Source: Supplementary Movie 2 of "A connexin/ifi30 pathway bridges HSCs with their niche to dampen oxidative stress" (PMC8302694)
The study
The authors use live zebrafish embryos to study how haematopoietic stem and progenitor cells (HSPCs) and their surroundings interact in the caudal haematopoietic tissue (CHT) of the tail, the embryonic niche equivalent to the mammalian fetal liver. One gene they test is ifi30, which encodes a thiol reductase known from antigen processing.

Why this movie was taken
It follows HSPCs in the CHT of a live, anaesthetised kdrl:mCherry;cmyb:GFP embryo injected with an ifi30 morpholino (knockdown); a separate movie shows the control. Red (kdrl:mCherry) marks endothelial cells; green (cmyb:GFP) marks HSPCs. Single panel, confocal, 20x water objective, z-step 7 µm, shown as maximum intensity projections, with the CHT turned horizontal, GFP background subtracted and drift corrected where needed. One stack every 7 min for 6 h, from about 42 to 48 hours post fertilisation; 53 frames. No clock is printed. Scale bar 20 µm.

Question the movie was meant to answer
How do the cmyb:GFP cells behave in the CHT over these hours when ifi30 is knocked down, and does their number change?

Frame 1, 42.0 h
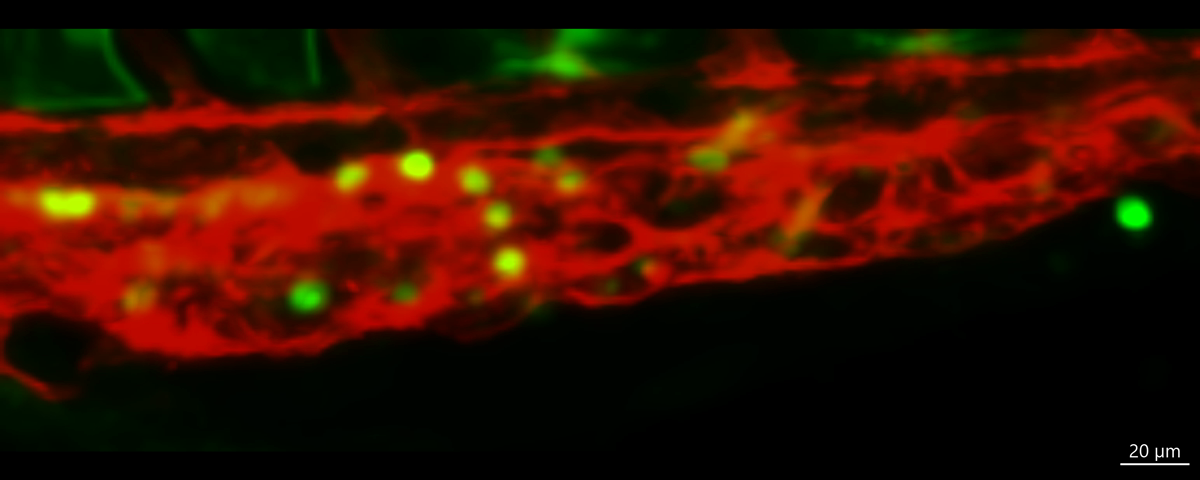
The caudal haematopoietic tissue is a temporary blood stem cell niche, built from a venous plexus beneath the caudal artery together with stromal cells and macrophages that this movie does not label. In zebrafish, HSPCs emerge from the floor of the dorsal aorta, enter the circulation and lodge here from the second day. Endothelial cells can then wrap around them, and they divide, differentiate or leave for the thymus and kidney. Their number therefore reflects arrival, division, departure and death together. The experiment asks whether that balance changes when ifi30 is knocked down; which cells need ifi30 cannot be told from this frame.

At 42 h the niche is structurally in place: kdrl:mCherry endothelium outlines the artery and a plexus of channels around unlabelled stromal gaps, tapering toward the tail tip. HSPCs have already seeded it despite the knockdown, with roughly a dozen rounded cmyb:GFP cells, mostly in the broader, probably anterior part. Many overlap mCherry, through endothelial origin or projection over vessels. Fainter elongated cells are less certainly HSPCs. The bright cell outside the plexus, in the ventral fin, lacks mCherry and is probably not a niche HSPC; the dorsal GFP is likewise outside the niche. One frame cannot show whether seeding is reduced.

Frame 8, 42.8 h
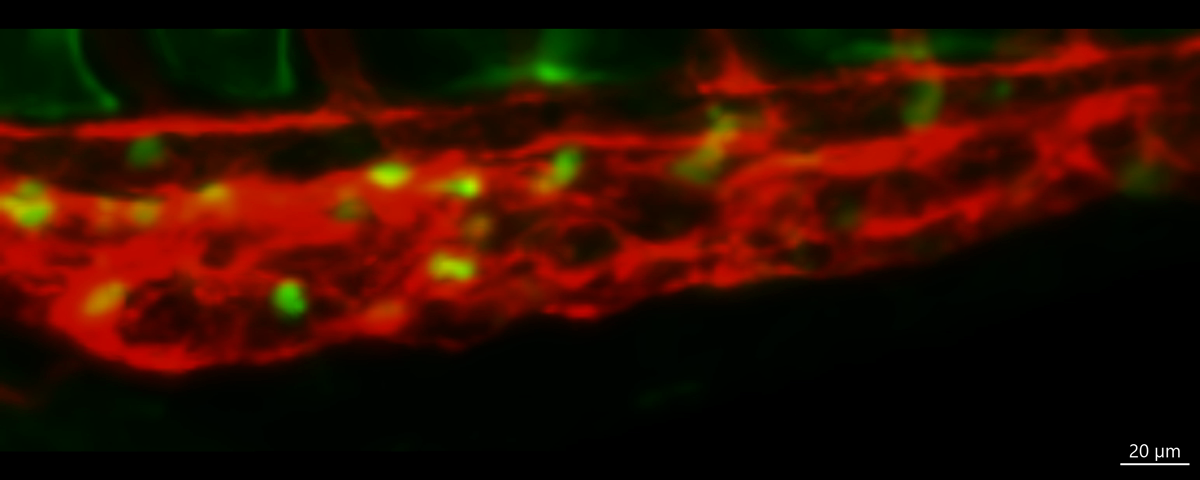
The niche is exchanging cells rather than filling or emptying steadily: some HSPCs hold their places while others come and go. Two GFP-positive cells in the anterior ventral plexus stay throughout, one of them overlapping mCherry, as expected of lodged cells. A bright round cell beside the overlapping one is present in a single stack and gone 7 min later, more likely a brief stop during circulation than lasting retention. Another round cell lies in the caudal artery's lumen at the end, probably in transit. One mid-plexus cell shifts about one cell diameter between neighbouring stacks and becomes two-lobed; division or two touching cells are both possible, as for the anterior cluster.

The cell outside the plexus changes shape and moves to its edge as it fades, suggesting a motile leukocyte. Several upper plexus cells dim or vanish after 42.2 h, but the vessel pattern changes too, so a depth shift could contribute. No net loss is established, and without the control none of this can be assigned to ifi30.

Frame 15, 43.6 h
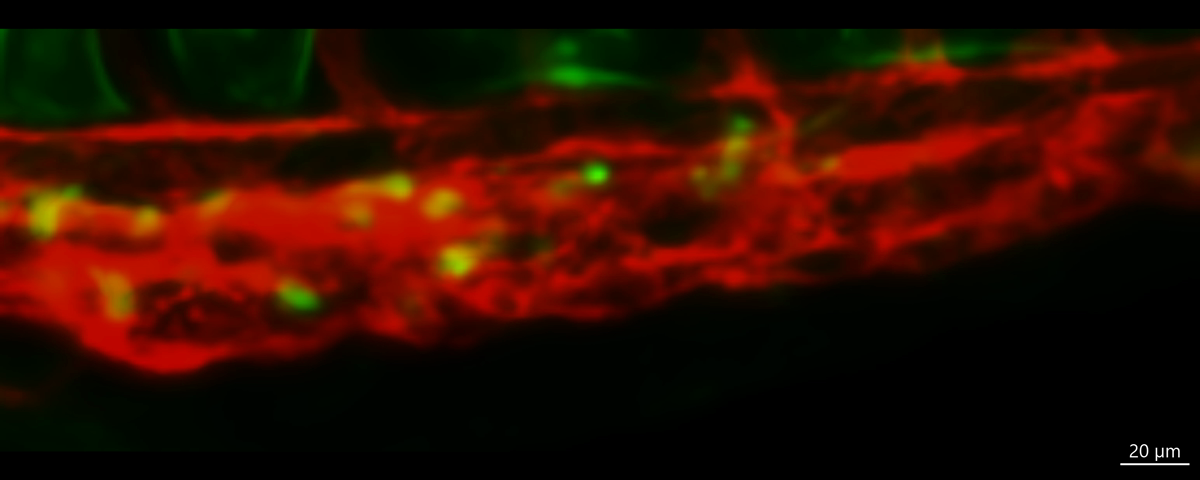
The resident HSPCs are mostly holding position while changing shape, so the niche retains its population with little net change: about a dozen GFP-positive cells remain in the plexus. The mCherry-overlapping cell at the anterior ventral edge rounds up by 42.9 h, stays compact for about 20 min, then elongates again beside the stromal gap. Rounding can precede mitosis, but no separate daughters appear, so reshaping against the vessel wall is at least as likely. Its GFP-only neighbour also stays throughout.

The arterial cell is gone one stack later, supporting transit. The two-lobed mid-plexus cell becomes one round cell by 42.9 h and remains so, which weakens the earlier division reading. Two cells along the plexus roof are round and bright from about 43.2 to 43.5 h, so the upper region has not emptied. They look dimmer at 43.6 h, when vessel detail also shifts, so depth could explain it. Farther back under the roof, an mCherry-poor cell with a dimmer companion on its anterior side has held the same site since about 42.6 h. It stands out at 43.6 h as the mCherry around it dims, so it is another lodged resident, not a new arrival.

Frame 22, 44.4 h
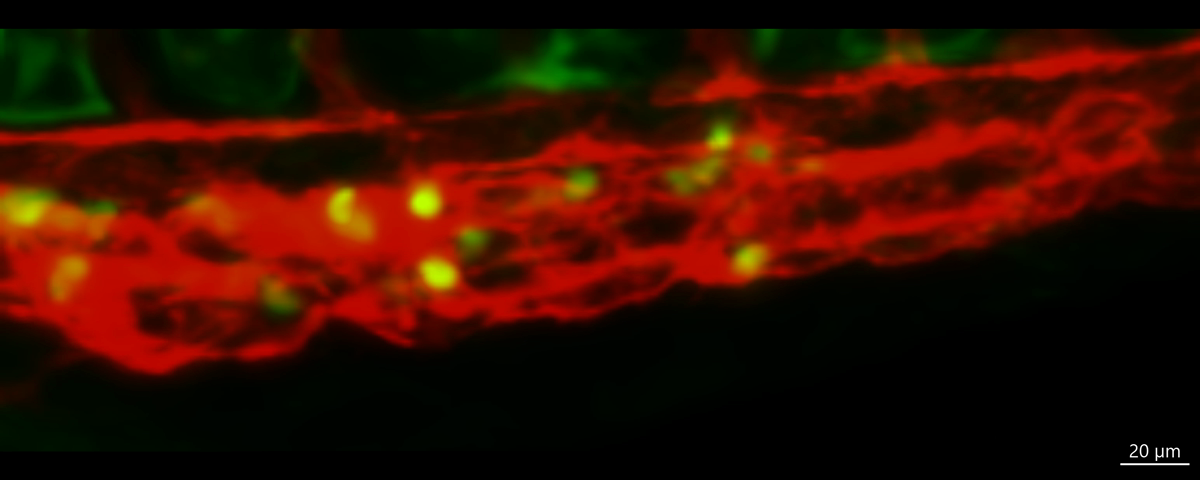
The niche gains at least one HSPC and keeps most residents, so knockdown has not stopped cells lodging in this embryo. A rounded GFP-positive cell appears on the posterior ventral vessel at 43.7 h, shifts inward and stretches by 44.3 h, then is round at the ventral wall at 44.4 h. If it is one cell, as seems likely, it was probably delivered by blood and is crawling along endothelium. The mCherry-poor cell under the posterior roof also keeps its site and its dimmer companion. It has now been there for almost two hours, which is retention rather than passage.

One roof HSPC moves about a cell diameter onto its fainter neighbour by 44.2 h and remains against it. The pair therefore comes from two cells meeting, not division. The other roof cell and the mid-plexus cell barely move, as expected of lodged cells; the roof cells' brightening supports the depth explanation for their earlier dimming. The anterior ventral cell shifts anteriorly, rounds and re-elongates without daughters, again favouring reshaping over mitosis.

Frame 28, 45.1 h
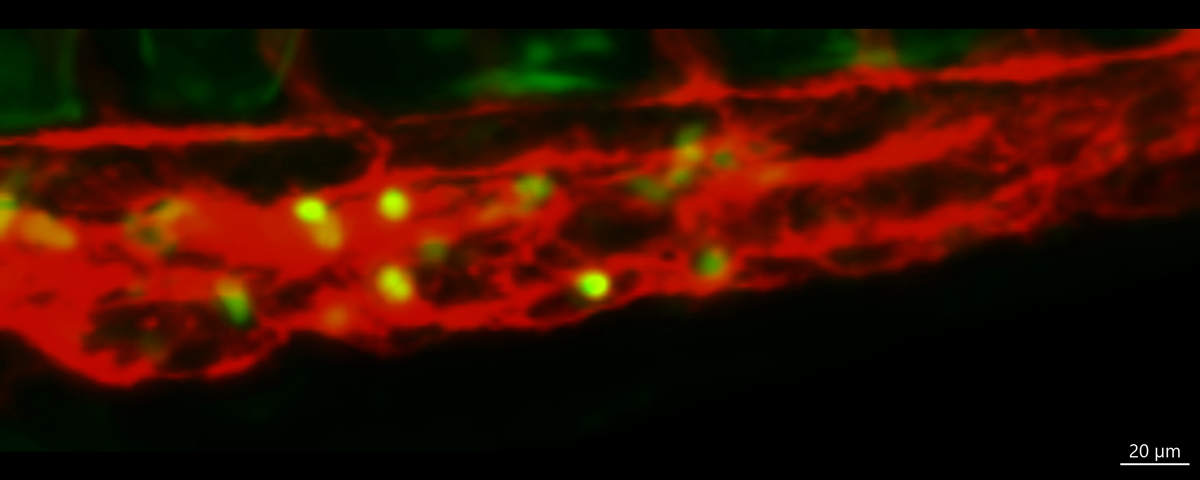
The niche keeps about the same number of HSPCs while individual cells change sites, so a stable count hides turnover. A GFP-positive cell, faint in the mid-plexus at 44.5 h and bright at 44.7 h, shifts roughly 15 µm ventrally in under half an hour and is still on the ventral vessel at 45.1 h. Blood flow would carry a free cell away in seconds, so it is probably crawling on endothelium before lodging. The earlier posterior arrival also remains, which strengthens the case that knockdown cells can be retained.

The long-resident anterior ventral cell instead leaves its site: it reorients, moves posteriorly, breaks into faint streaks by 44.8 h and is then gone. A dim cell appears near the roof at about that time, so it may have migrated there; entry into blood, a depth change or death remains possible. Its long stay was therefore not permanent lodging. The roof pair stays in contact, and no division is resolved. The cluster at the anterior edge is partly drifting out of view, so its decline is not real loss.

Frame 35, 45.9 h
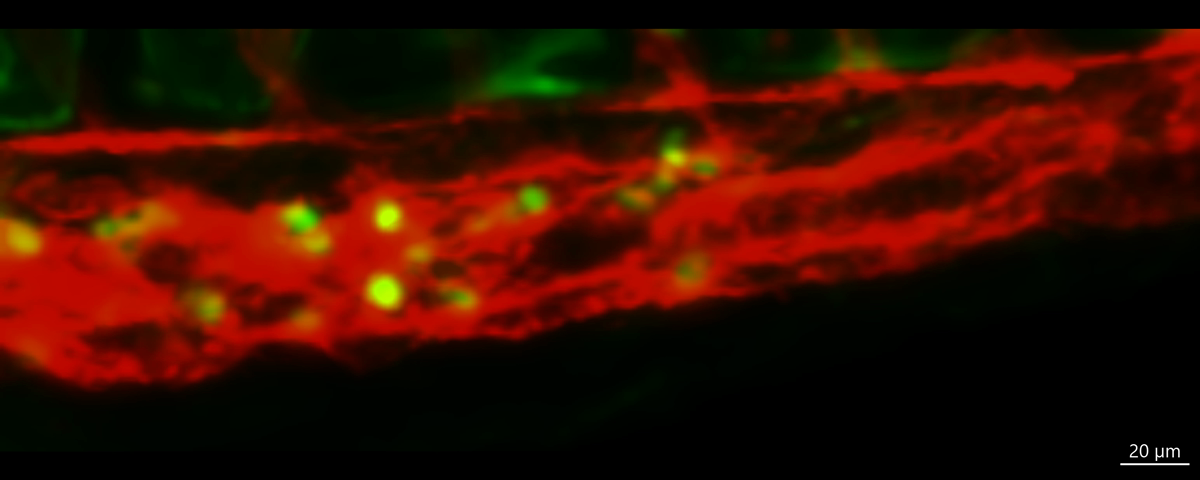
The niche again redistributes HSPCs without a clear change in number. The bright cell on the ventral vessel sits still until about 45.3 h, then travels some 30 µm anteriorly by 45.7 h and slows. The dimmer, elongated cell nearby at 45.9 h is probably the same one, flattening or shifting in depth. Its move averages about 1.5 µm per minute and is little faster at its quickest, far too slow for free circulation. Venous blood in this region normally drains anteriorly, so the cell probably crawled or was nudged downstream while attached. The earlier reading that it was about to lodge was premature: this was a pause.

The mid-plexus cell stays and becomes round and bright, but no daughters appear. The anterior ventral GFP-only cell rounds up by 45.7 h as mCherry encroaches on its stromal gap; endothelial enclosure is possible, though projection could produce the same overlap. The roof pair repeatedly changes shape and briefly looks three-lobed, so a third cell or division remains unresolved. The posterior arrival persists, further supporting retention despite knockdown.

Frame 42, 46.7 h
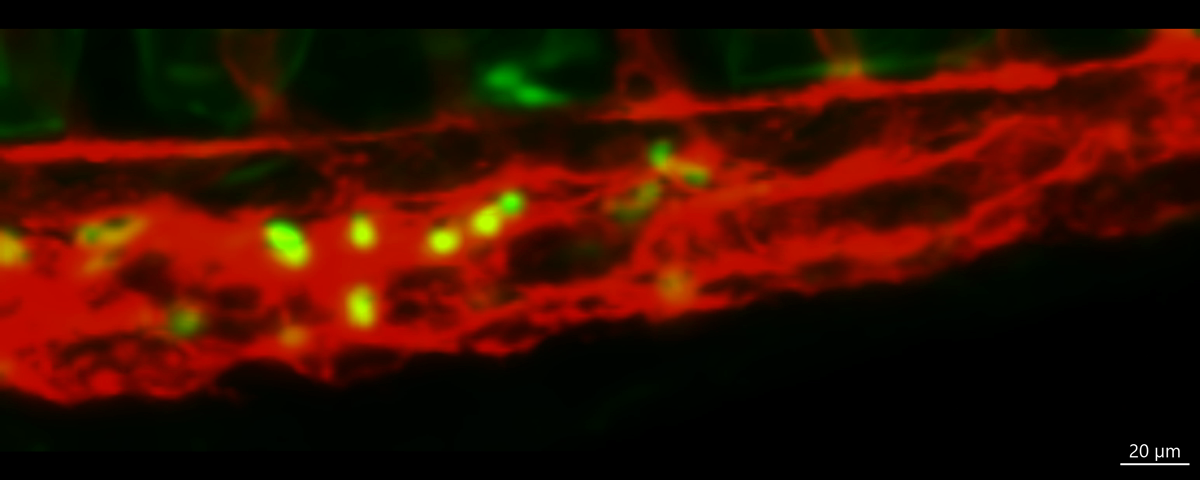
The HSPCs gather toward the plexus roof, mainly by moving within the niche. The mCherry-poor roof resident, long paired with a dim companion, ends as the posterior member of a row of three. An elongated cell brightens just anterior to it by 46.2 h, probably that companion or another dim cell nearby. The recent traveller on the ventral vessel rounds up, then is gone from its site at 46.3 h, just as another cell appears dorsal to it. That cell then elongates and settles between the other two. If it is the traveller, it crossed nearly 30 µm in about 35 min, a crawling speed of under 1 µm per minute, so knockdown leaves it motile. Division of the elongated cell could also give two bodies, but would leave the ventral loss unexplained.

The bright mid-plexus cell does not join the row; it stays below the roof. A second GFP-positive cell beside the anterior ventral resident lasts one stack, as does one in the posterior plexus; both are probably brief visitors. The roof pair stays in contact and the posterior arrival persists, dimmer. More cells are bright, but total number has not clearly risen.

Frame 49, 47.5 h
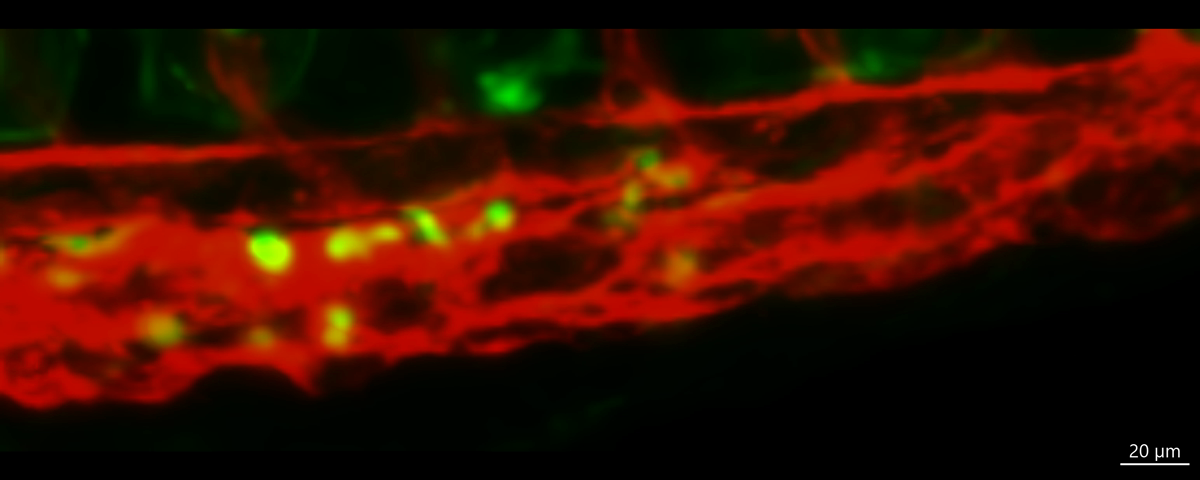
The niche's lodged HSPCs stay while other GFP-positive cells pass through. At 46.8 h a line of round GFP-positive bodies runs along the posterior plexus, then is gone 7 min later, so these were almost certainly carried by blood. They may be several cells, or one slower-moving cell caught at successive depths of the same stack, so they cannot be counted as arrivals.

In the row of three, the two anterior cells close up by 47.1 h, then move anteriorly; after allowing for tissue drift they advance roughly 5–10 µm. The front one stretches toward the next roof cell and appears to touch it at 47.5 h, while the posterior one stays. This again suggests crawling along endothelium.

The bright ventral cell below alternates between oval and two-lobed, so neither reshaping, two overlapping cells nor early division can be excluded. The more anterior ventral cell overlaps mCherry more by 47.3 h, compatible with endothelial enclosure or a depth shift. The posterior arrival persists, and resident number has not clearly changed.

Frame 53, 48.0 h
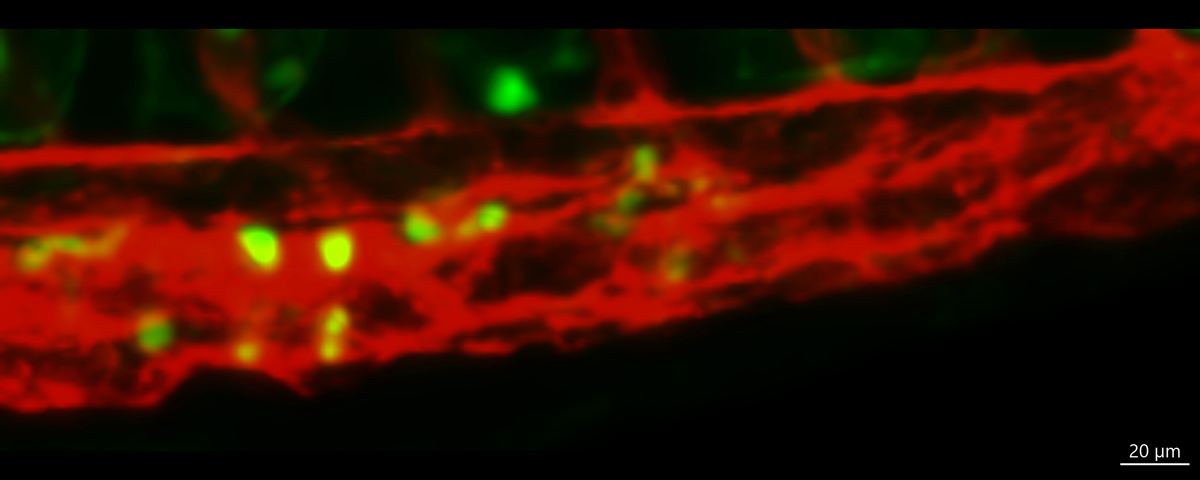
The niche ends the recording with HSPCs retained and still moving, but with no clear gain in number. The front cell of the row completes its advance: the bridge to the next roof HSPC is gone at 47.7 h, no separate front cell is left, and the roof body has about doubled in area and GFP. The two have therefore probably come together, as the roof pair did earlier, and lie against or over each other in one outline that is compact and still large at 48.0 h. Swelling of a single cell before mitosis is less likely, because the front cell's loss would then need its own explanation. The roof pair ahead of them stays together, oblique at the vessel's edge. A GFP-positive cell below what is left of the row appears only at 47.9 h, probably a passing visitor.

The ventral cell is a single rod until 47.9 h, then has two lobes about 8 µm apart with a deeper waist than before. They have not separated, so reshaping, overlapping cells or a division just beginning to finish all remain possible. The more anterior ventral cell now overlaps mCherry less, which weakens the earlier enclosure reading. The posterior arrival persists, dimly.

Over six hours, roughly a dozen bright cells, or about 20 with dim ones, remain despite turnover. Knockdown therefore permits lodging and movement here, but one embryo cannot show whether it limits expansion.

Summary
The CHT is a venous plexus where blood-borne HSPCs lodge against endothelium; their number reflects arrival, division, departure and death. At 42.0 h the knockdown niche already holds roughly a dozen bright cmyb:GFP cells, with dimmer ones, within and around kdrl:mCherry vessels. From then on it keeps a similar number while turning over its occupants. Some cells appear for a single stack, as expected of circulating cells, including a line of bodies at 46.8 h. Others stay: an mCherry-poor roof cell holds its site from about 42.6 h, a posterior arrival at 43.7 h persists dimly to 48.0 h, and two roof HSPCs meet by 44.2 h and remain together. A long-resident anterior ventral cell leaves its site around 44.8 h, perhaps toward the roof. Residents also relocate, probably by crawling on endothelium: one ventral cell shifts about 30 µm between 45.3 and 45.7 h, HSPCs form a roof row by 46.7 h, and the front cell of that row apparently joins the next roof HSPC by 47.7 h. Many cells round up or become lobed, but no division is clearly resolved. The vessel network persists throughout.

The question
Knockdown HSPCs can lodge, stay, change shape and move between sites: compare 43.6, 45.1 and 46.7 h, and the posterior cell still present at 48.0 h. Their number shows no clear gain or loss: about 19 GFP-positive bodies, dim ones included, in the first hour and about 20 in the last, in the tissue that stays in view. Stricter detection gives a rise of up to about 30%, at least partly because cells brighten. In Supplementary Movie 1, which appears to be the control, the same count climbs from about 26 to 35, and by about 30–60% across detection settings. The difference is in the direction expected if ifi30 supports HSPC expansion. It remains a comparison of one embryo with another; cells overlap in projection and dim with depth, and the two embryos start with different numbers. Whether seeding, division, survival or retention differs cannot be told from counts. Another group reports a narrower caudal vein plexus and fewer macrophages in ifi30 morphants (PMC9325957), so a niche effect is possible. More embryos and rescue are needed.

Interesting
First, no lodged HSPC clearly divides in six hours, despite repeated rounding and lobing; the ventral cell's two lobes at 48.0 h are the nearest case. Proliferation could be low, but divisions could be missed at 7 min and 7 µm sampling; I have low confidence that this reflects knockdown. Phospho-histone H3 or EdU labelling and a nuclear reporter, compared with controls and rescued embryos, would test it.

Second, lodging looks reversible: cells pause, then relocate over tens of micrometres at about 1–2 µm per minute. HSPCs may sample several endothelial sites, and some end against another HSPC. I am moderately confident of relocation, less so of active crawling. Photoconverting single cells and imaging every 30 s, with flow altered, would separate crawling from dragging.

Third, GFP-positive cells differ in mCherry: the anterior ventral resident at 42.0 h is largely GFP-only, while many roof cells overlap mCherry. This could mean different origin, maturity or myeloid identity, or merely projection over vessels. Confidence is low. Single z-planes, lineage tracing and a myeloid reporter such as mpeg1 or mpx would help.

